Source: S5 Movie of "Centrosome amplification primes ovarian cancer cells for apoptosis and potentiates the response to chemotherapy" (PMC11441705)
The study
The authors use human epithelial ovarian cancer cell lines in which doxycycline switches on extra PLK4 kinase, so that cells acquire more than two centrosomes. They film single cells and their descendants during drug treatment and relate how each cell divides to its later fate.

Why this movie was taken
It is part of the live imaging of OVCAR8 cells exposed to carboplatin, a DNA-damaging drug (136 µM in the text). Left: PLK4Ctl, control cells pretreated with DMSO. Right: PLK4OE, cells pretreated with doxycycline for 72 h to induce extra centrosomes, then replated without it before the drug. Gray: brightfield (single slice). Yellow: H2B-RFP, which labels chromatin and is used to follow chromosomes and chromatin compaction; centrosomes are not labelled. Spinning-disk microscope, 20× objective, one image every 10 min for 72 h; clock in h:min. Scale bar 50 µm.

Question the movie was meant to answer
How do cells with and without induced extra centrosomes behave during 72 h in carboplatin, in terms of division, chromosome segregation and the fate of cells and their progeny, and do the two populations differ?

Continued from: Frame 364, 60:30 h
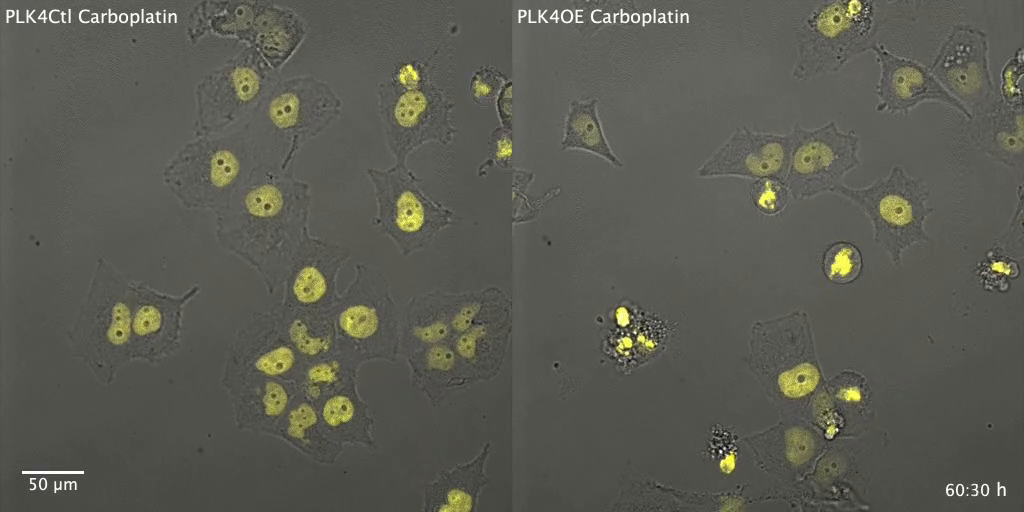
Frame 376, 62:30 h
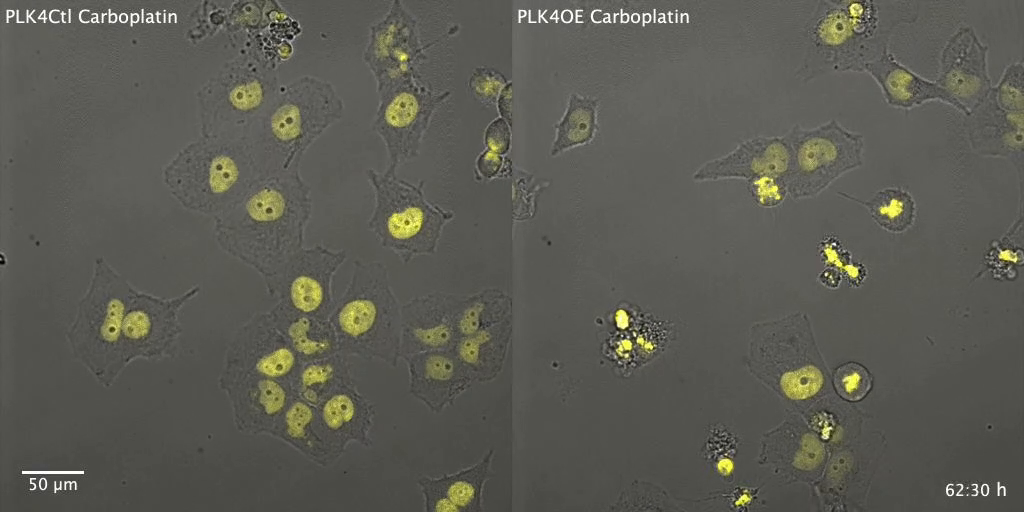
Cells leave prolonged mitosis in different ways. The control cell arrested since about 55:20 exits after more than 5 h without completing division: its chromatin splits into uneven masses by 61:10, then becomes several dim, small nuclei in a respread cell by 61:50. This fits slippage or an abortive anaphase without cytokinesis. The lower of the two mitotic controls at the edge attempts cytokinesis: it elongates from about 61:20, and by 62:30 a furrow pinches two lobes with chromatin at the junction, suggesting a bridge of unresolved DNA. The chromatin of its upper neighbour dims without separating. Another control, one of the upper cells with several nuclei, dies from interphase: it is spread at 61:10 and a blebbing body with clumped chromatin by 61:30, the first clear control death.

In PLK4OE, the isolated cell dies in a failed exit. Its chromatin stretches across a constricting cell at 62:10, and the cell fragments by 62:30, after about 5 h. The edge cell instead slips out of mitosis, respreading with one dim nucleus by about 62:20. The notched-nucleus cell was entering mitosis, since it stays round and condensed without blebbing. A spread cell rounds up at 62:20 with lobed, compact chromatin; multipolarity is possible but unproven. At the lower edge, an interphase nucleus collapses between 60:40 and 60:50, consistent with apoptosis.

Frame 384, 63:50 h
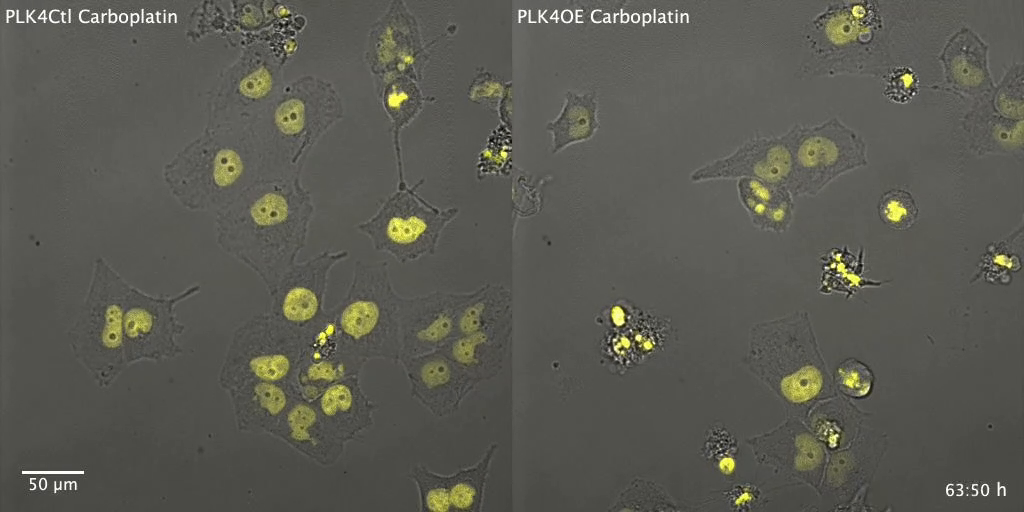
Damage is now killing control cells both after mitosis and from interphase. A ragged, lobed nucleus in the column, probably a daughter of the 52 h division, is decondensed at 63:10 but fragmented inside a shrunken, granular body by 63:20. Such a fast collapse suggests apoptosis, here about 11 h after a bipolar but faulty division. The edge cell that began cytokinesis is blebbing by 63:00, with broken chromatin clumps, so it dies during or just after that attempt. Its upper neighbour has dim, undivided chromatin by 63:40, consistent with slippage. Below the multinucleated survivor, another control retracts around bright, irregular chromatin by 63:40; mitosis or death remains open.

In PLK4OE, the condensed cell beside the pair leaves mitosis after about 3 h. Its chromatin separates unevenly by 63:00, then forms several unequal, decondensing nuclei by 63:50. A multipolar or failed segregation would explain this, but poles are unseen. The notched-nucleus cell's chromatin starts to loosen, outcome unclear. An upper cell condenses its chromatin at 63:00, rounds smoothly with a compact mass from 63:10 to 63:40, and blebs by 63:50. This order fits death in mitosis, after less than an hour, rather than apoptosis from interphase.

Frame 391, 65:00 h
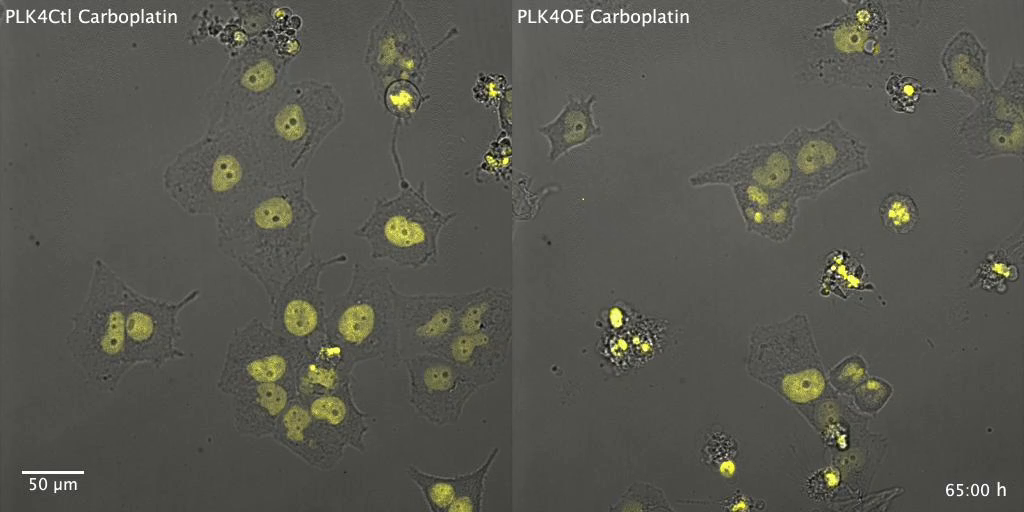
Death now follows both interphase and failed mitosis. The PLK4OE cell that condensed beside the large rounded nucleus, the notched-nucleus one, finally divides: its chromatin stretches into two masses by 64:10, a furrow separates two lobes by 64:20, and their nuclei are dimming by 65:00. This is an apparently bipolar division after about 3.5 h in mitosis, so the spindle checkpoint was eventually satisfied or overridden. Uneven bright patches in the daughters leave missegregation possible.

Its lower neighbour dies: the nucleus is decondensed until 64:40, the cell is granular by 64:50 and its chromatin collapsed by 65:00, consistent with apoptosis from interphase. The upper control edge cell also dies, turning granular at 64:40 with collapsed chromatin by 65:00, but it had been in mitosis since 58:40 and had slipped out with dim, undivided chromatin about an hour or two earlier. Its death therefore follows a failed mitosis.

The control cell below the multinucleated survivor was entering mitosis, since it rounds smoothly without blebbing, but its ragged chromatin forms no stable plate. The isolated PLK4OE mitotic cell's chromatin separates into clumps by 65:00; multipolar segregation or death remains open. The PLK4OE cell with several unequal nuclei respreads, surviving its faulty mitosis so far.

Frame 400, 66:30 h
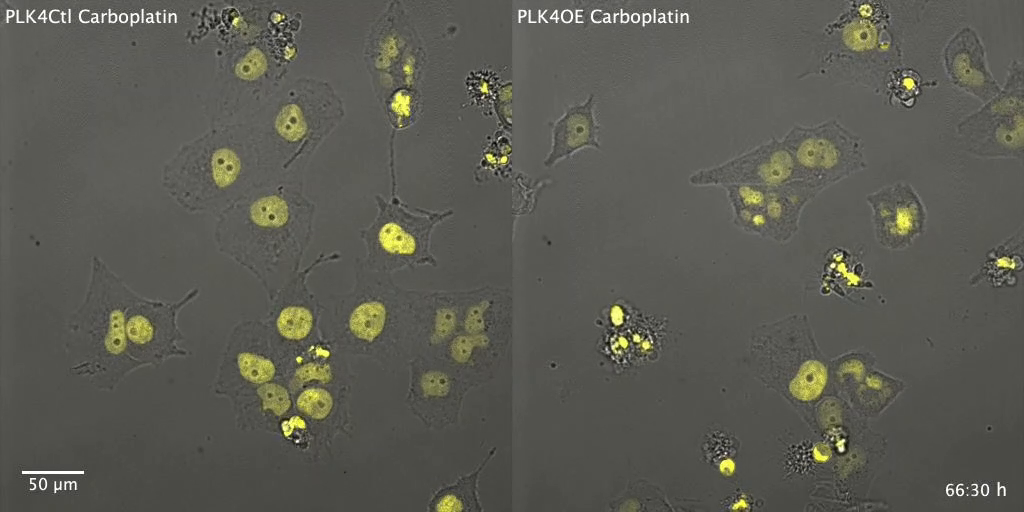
Failed mitosis now produces multinucleated survivors. The isolated PLK4OE mitotic cell gives strong evidence for an attempted multipolar division. Its chromatin is in clumps at 65:00, then its body splits into at least three lobes around branched chromatin at 65:10–65:20. By 65:30 the lobes have merged back, and by 66:30 one respread cell holds unequal, partly decondensed masses. This fits a multipolar attempt whose furrows regressed, probably because chromatin lay across them; poles remain unseen, so extra centrosomes are only a likely cause.

The control cell in mitosis since about 63:40 loses its rounded shape from 66:00 without separating its ragged, bright chromatin, suggesting slippage, although death is possible. At the base of the column, another control nucleus is decondensed at 65:30, shrinking and brightening at 65:40, then collapsed beside blebs by 66:00, consistent with apoptosis from interphase. It is probably one of the ragged daughters of the 37 h division, so a faulty bipolar division may be followed by death more than a day later.

The two recent PLK4OE daughters respread, but their nuclei remain elongated and irregular, so that apparently bipolar division was probably faulty too.

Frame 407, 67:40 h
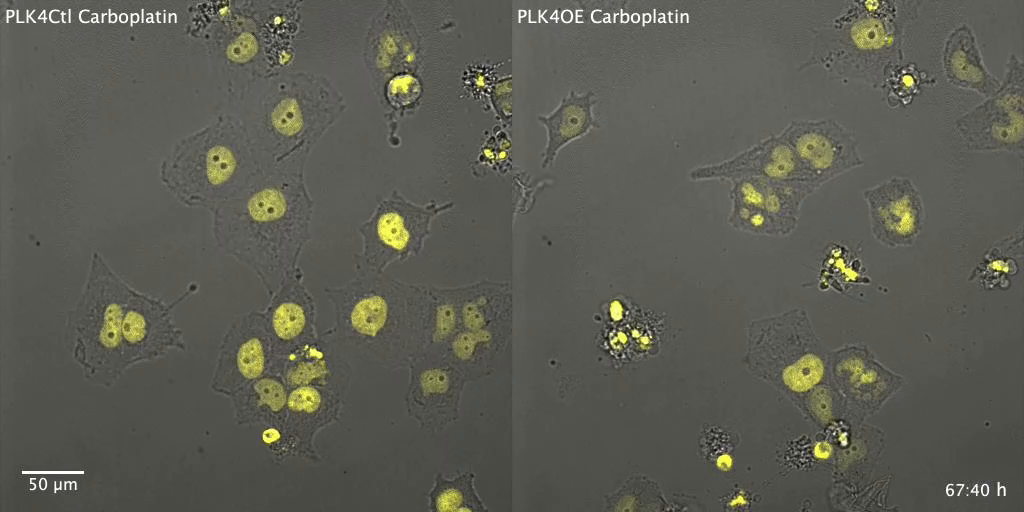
Death and failed mitosis now unfold slowly, and I see no cell newly entering mitosis in either population. The control cell beneath the multinucleated survivor has not settled into a stable interphase. Its bright chromatin breaks into several clumps by 66:50, its body bulges sideways by 67:20, and by 67:40 it is round again with chromatin pushed to one side. Such shape changes fit an abortive exit from mitosis after about 4 h, as cortical contraction starts without chromosome separation, although death during that exit is not excluded. At the base of the column, the dying control cell's chromatin shrinks to one small dense ball while its blebs swell and fade, consistent with late apoptosis and membrane failure.

In PLK4OE, the cell with the failed, probably multipolar division stays spread as its chromatin dims into irregular masses, so it is surviving mitotic exit so far. The two recent daughters now look like one spread cell with several chromatin masses; their furrow has probably regressed, so that division may have ended as a binucleate or multinucleate cell.

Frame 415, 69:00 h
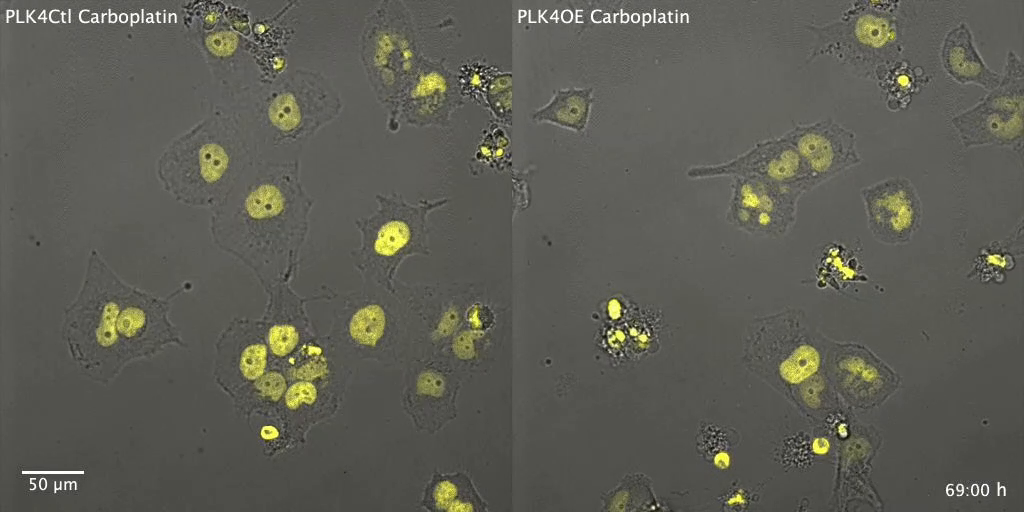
The control cell beneath the multinucleated survivor slips out of mitosis. It is round at 67:40, but from 68:20 it flattens and reattaches, and by 69:00 it has respread with one bright, clumped chromatin cap and a dimmer, patchy remainder. It has left mitosis after about 4.5 h with no lasting separation of daughters, probably carrying all its damaged chromatin in one cell. Partial decondensation fits falling CDK1 activity, although death could still follow.

A control cell in the group at the edge meanwhile dies from interphase. Its nucleus is decondensed at 68:30, irregular in granular cytoplasm at 68:50, and a bright clump in a small, rounded body at 69:00, consistent with apoptosis. The adjacent nuclei remain decondensed, so death is cell by cell. This group descends from the divisions at 45–47 h, so the dead cell too had probably divided once in the drug.

In PLK4OE, no new mitosis or death is evident. The cells with fragmented or irregular nuclei remain spread, so faulty mitosis is not immediately lethal here.

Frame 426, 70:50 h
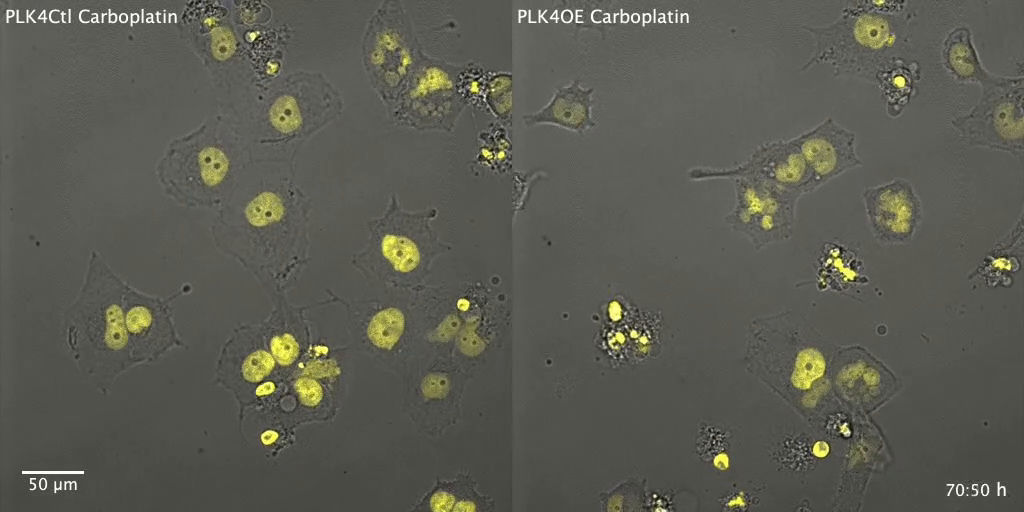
Another control cell dies straight from interphase, so this route keeps operating without induced extra centrosomes. In the crowded group at the base of the column, one nucleus is decondensed until 69:20 and a bright, jagged strip by 69:40. By 70:00 the cytoplasm around it is granular and blebbing, and by 70:50 the chromatin is a small dense remnant beside a clear, swollen bleb. The strip could pass for a metaphase plate, but no smooth rounding or segregation follows, so caspase-driven apoptosis is likelier. The notched nucleus that collapses is probably the second ragged daughter of the 37 h division, which would make both daughters of that faulty division dead about 28 and 32 h later. The nuclei pressed against it stay decondensed, which indicates a separate cell whose death does not spread.

The control cell dying at the edge shrinks to one compact ball by 70:00 as its blebs fade, consistent with late apoptosis.

The slipped control cell stays spread with clumped chromatin, but its cytoplasm now looks more vacuolated, perhaps from stress. In PLK4OE, I see no new mitosis or death; cells with fragmented nuclei survive, without visible recovery of normal nuclear shape.

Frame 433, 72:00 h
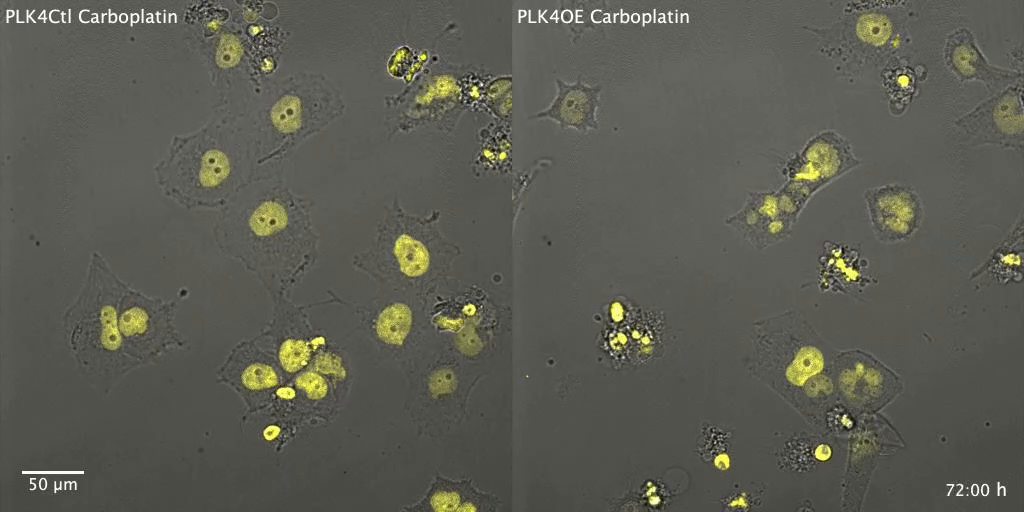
At the end of 72 h, controls are dying both after failed mitosis and from interphase. The multinucleated control that left mitosis near 62 h is still spread at 70:50, but it retracts by 71:00 as its nuclei brighten, and by 71:40 it is a rounded, blebbing body with chromatin in clumps. Apoptosis is likelier than a new mitosis, so its failed division only delayed death by about 9 h. In the edge group, a second nucleus beside the dead cell is decondensed until 71:20 and a bright crescent in granular, retracted cytoplasm by 72:00, suggesting interphase death. The slipped control persists, but contracted.

In PLK4OE, one nucleus of the upper pair collapses between 71:20 and 71:40 as its cell's long process retracts, again without visible mitosis; its fragmented neighbour survives.

Clear PLK4OE deaths began near 19:30, clear control deaths only after about 61 h. This fits extra centrosomes lowering the death threshold, with multipolar division not always required, but a few cells cannot prove it.

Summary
Carboplatin crosslinks stall replication and activate S/G2 checkpoints. Cells that pass them with damage may missegregate chromosomes, slip out of mitosis or die.

Until about 20 h, cells in both populations divided, almost always with one plate and two chromatin masses; at least seven PLK4OE cells did so before 09:00. Cytokinesis nevertheless appeared to fail in two controls by 16 h. After a quiet interphase period, controls divided again from 36 h to 52 h, often leaving ragged nuclei, so the block leaked. In PLK4OE no mitosis was visible between about 13 h and 45 h. One PLK4OE cell died from interphase near 19:20, others followed from about 41 h, and a probably multipolar mitosis at 46:30 left a multinucleated cell that died at 56 h.

From about 55 h, mitoses in both populations often lasted 3–5 h and often ended in slippage, multiple nuclei, furrow regression or death. Clear control deaths began at 61:30. At 72 h, both fields contained apoptotic bodies beside attached survivors, many with abnormal nuclei.

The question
The movie answers partly. Both populations divide, missegregate and die in carboplatin. In these fields PLK4OE cells die earlier (19:20, 41:00, 46–51 h), while controls are still dividing and die clearly only from 61:30. I count about 13 clear PLK4OE deaths, three in or just after mitosis (50:40, 62:20, 63:50), and nine control deaths, one during cytokinesis (63:00) and two after slippage or failed mitosis (64:50, 71:30). The other PLK4OE deaths begin in interphase (51:00, 58:30, 65:00), so multipolar division is not always needed; this fits a lowered death threshold. Multipolar attempts appear in PLK4OE at 46:30 and 65:20, but early PLK4OE divisions are bipolar and controls also become binucleate (15:50) or multinucleated (61:50). With one field each, few cells, no centrosome marker and no untreated arm, the movie cannot establish the size or cause of the difference. In the paper's untreated movie both populations go on dividing and multiply over 72 h.

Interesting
1. Nuclei roughly double in area, from a median near 210 µm² at the start to about 450 µm² at 55–60 h in both populations, a growth not seen in the untreated controls. The cells may keep growing in G2 or re-replicate DNA without dividing. I am confident of the enlargement, unsure of its cause. FUCCI imaging with DNA-content and EdU measurements would separate these.

2. Most mitoses before about 52 h took one to two hours; later ones often stalled for 3–5 h, even in controls. Late-entering cells may carry under-replicated or broken chromosomes that attach poorly. Confidence is moderate, given few events and exceptions of about 2.5 h at 42 h and 48 h. Imaging kinetochores and MAD2, with MPS1 inhibition, would test whether the spindle checkpoint causes the delay.

3. Two multinucleated cells, one per population, died about 9 h after failed mitosis, while others survived to 72 h, including a control binucleate since 16 h. Cytokinesis failure doubles centrosomes, so controls may acquire extra centrosomes too and perhaps activate PIDDosome–caspase-2 signalling. That pathway kills blood cells that fail cytokinesis, whereas epithelial lines more often arrest through p53 (PMC11524169), so its role in p53-mutant OVCAR8 cells is speculative. Labelling centrosomes, adding a caspase reporter and deleting PIDD1 in tracked cells would test it.

